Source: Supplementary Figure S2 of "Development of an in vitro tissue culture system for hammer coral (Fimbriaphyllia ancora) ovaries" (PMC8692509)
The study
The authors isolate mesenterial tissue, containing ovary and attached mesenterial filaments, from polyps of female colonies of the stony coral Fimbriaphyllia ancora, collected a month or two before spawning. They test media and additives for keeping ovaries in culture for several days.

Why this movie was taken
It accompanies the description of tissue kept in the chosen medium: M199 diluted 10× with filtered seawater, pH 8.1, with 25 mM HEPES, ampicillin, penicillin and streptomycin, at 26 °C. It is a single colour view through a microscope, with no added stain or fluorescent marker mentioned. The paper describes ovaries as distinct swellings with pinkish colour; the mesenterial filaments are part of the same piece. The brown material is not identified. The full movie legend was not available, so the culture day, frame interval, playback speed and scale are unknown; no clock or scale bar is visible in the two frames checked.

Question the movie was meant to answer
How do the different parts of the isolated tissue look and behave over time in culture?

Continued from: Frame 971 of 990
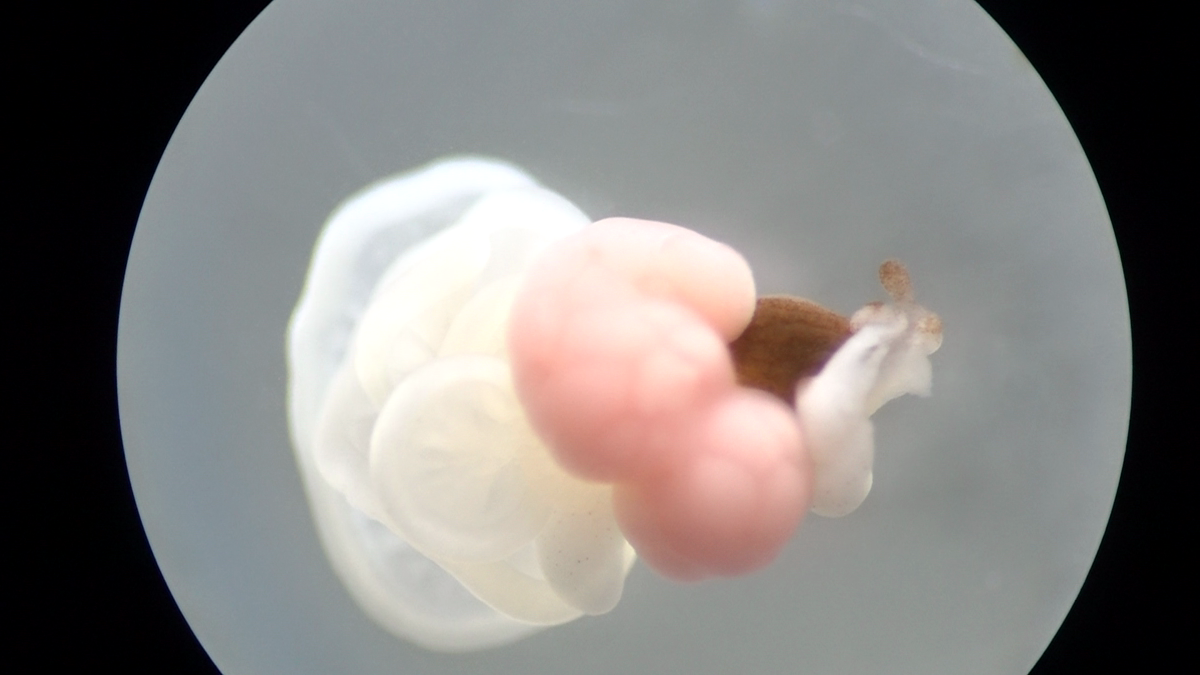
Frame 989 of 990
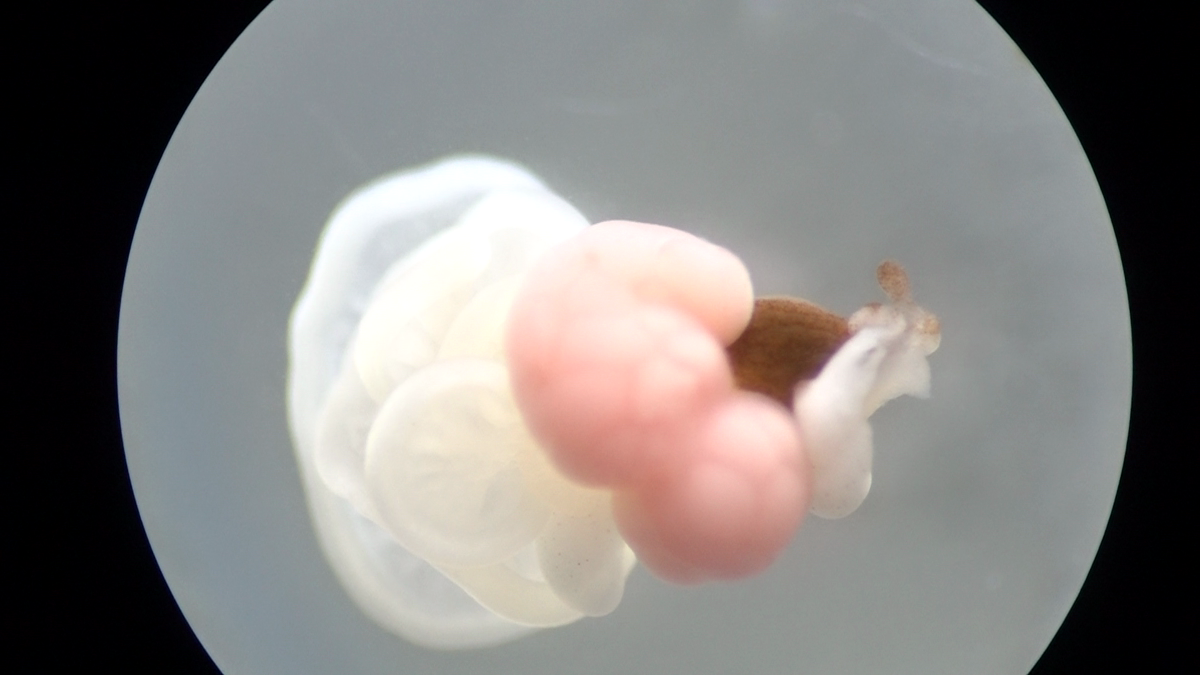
The explant is still turning when the movie ends, though this last interval is too short for much to change. The ovary and the pleated filament disc beside it both sink very slightly, and the disc edges a little away from the ovary while the outline of the outer translucent loop holds its place. Over so short a time, parts at different depths carried round by one roll could give this small mismatch, as could slight bending of the filaments.

A turn that continues to the end without an obvious pause is compatible with living, ciliated epithelium; filaments of another stony coral are listed as ciliated (PMC3145771). It is equally compatible with soft tissue carried by a swirl in the medium, so the motion alone does not show that the explant is alive.

The ovary stays full and attached, and the streaked brown tissue keeps its outline. The movie therefore supports structurally intact tissue, possibly with active cilia, but it cannot show whether the oocytes are alive or growing, or how long the tissue lasts in culture.

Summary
This coral mesentery explant stays connected while turning continuously from frame 1 to 989, against a dish that stays still. In this coral, oocytes grow in the mesentery's mesoglea between filament and retractor muscle (PMC3407244). Cilia, if still beating here, could turn a freed piece, but none are resolved. The few specks that can be followed in the medium creep along with the nearest tissue, so a swirl in the medium explains the turn as well.

By frame 249 the ovary's near face has rolled downward; then its end dips faster, until about 425. By 487 that tilt has reversed, and a filament beside the translucent loop shows a fan of folds. From 611 to 853 the roll carries a streaked brown body into view behind the ovary, while the brown-tipped end rises. Between 853 and 989 a filament loop opens into a pleated disc. The ovary looks different mainly because new lobes turn toward the viewer, whereas the filaments also bend relative to it. The ovary's surface stays full and smooth, with no visible shedding or oocyte release. Real time is unknown because the frame interval is not given.

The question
The movie answers partly. It shows appearance well: a lobed, pigmented ovary, looped and pleated filaments, pale opaque tissue and a brown body, all attached (frames 1, 487, 853, 989). It shows behaviour as a whole-piece roll with changing tilt and speed (1, 249, 363, 487, 853). The ovary and the dark-bearing end turn together almost as one rigid body. The filaments do not follow that turn exactly, so they probably flex, passively or by slow muscle action. Ciliary activity is possible but unproven. Without a culture day, time scale or comparison medium, the movie cannot show change over days, oocyte survival or growth, or whether this medium is better than others.

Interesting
1. The explant turns without an obvious pause, its ovary end dips faster from about frame 249, and the tilt reverses between 363 and 487. A free speck beyond that end rises, sinks and rises with it, so the fluid shares the motion. Cilia dragging water or a swirl carrying both would fit. Confidence in either is low. Film cilia and tracer beads at high speed, and compare fixed and cilia-blocked explants in still medium, before using rotation as a viability readout.

2. The brown body behind the ovary has a smooth edge and lengthwise streaks (853, 989), and a small brown finger stands beside it. Tentacle columns of this species are brown with algae while filaments hold few (PMC11269664), so this may be symbiont-bearing tissue cut out with the mesentery, which would bring algal RNA or DNA into ovary cultures. Confidence is moderate at best, since host pigment is possible. Test for chlorophyll fluorescence, then section it and sequence algal DNA.

3. The filaments border fans and discs with radiating pleats (487, 989), and they move differently from the ovary. A filament longer than its mesenterial sheet could gather it into ruffles, adding digestive surface. Confidence is fairly high for pleating, moderate for bending, low for the cause of either, because muscle contraction after cutting could add folds. Measure both edges before and after muscle relaxation with magnesium, and compare intact polyps.

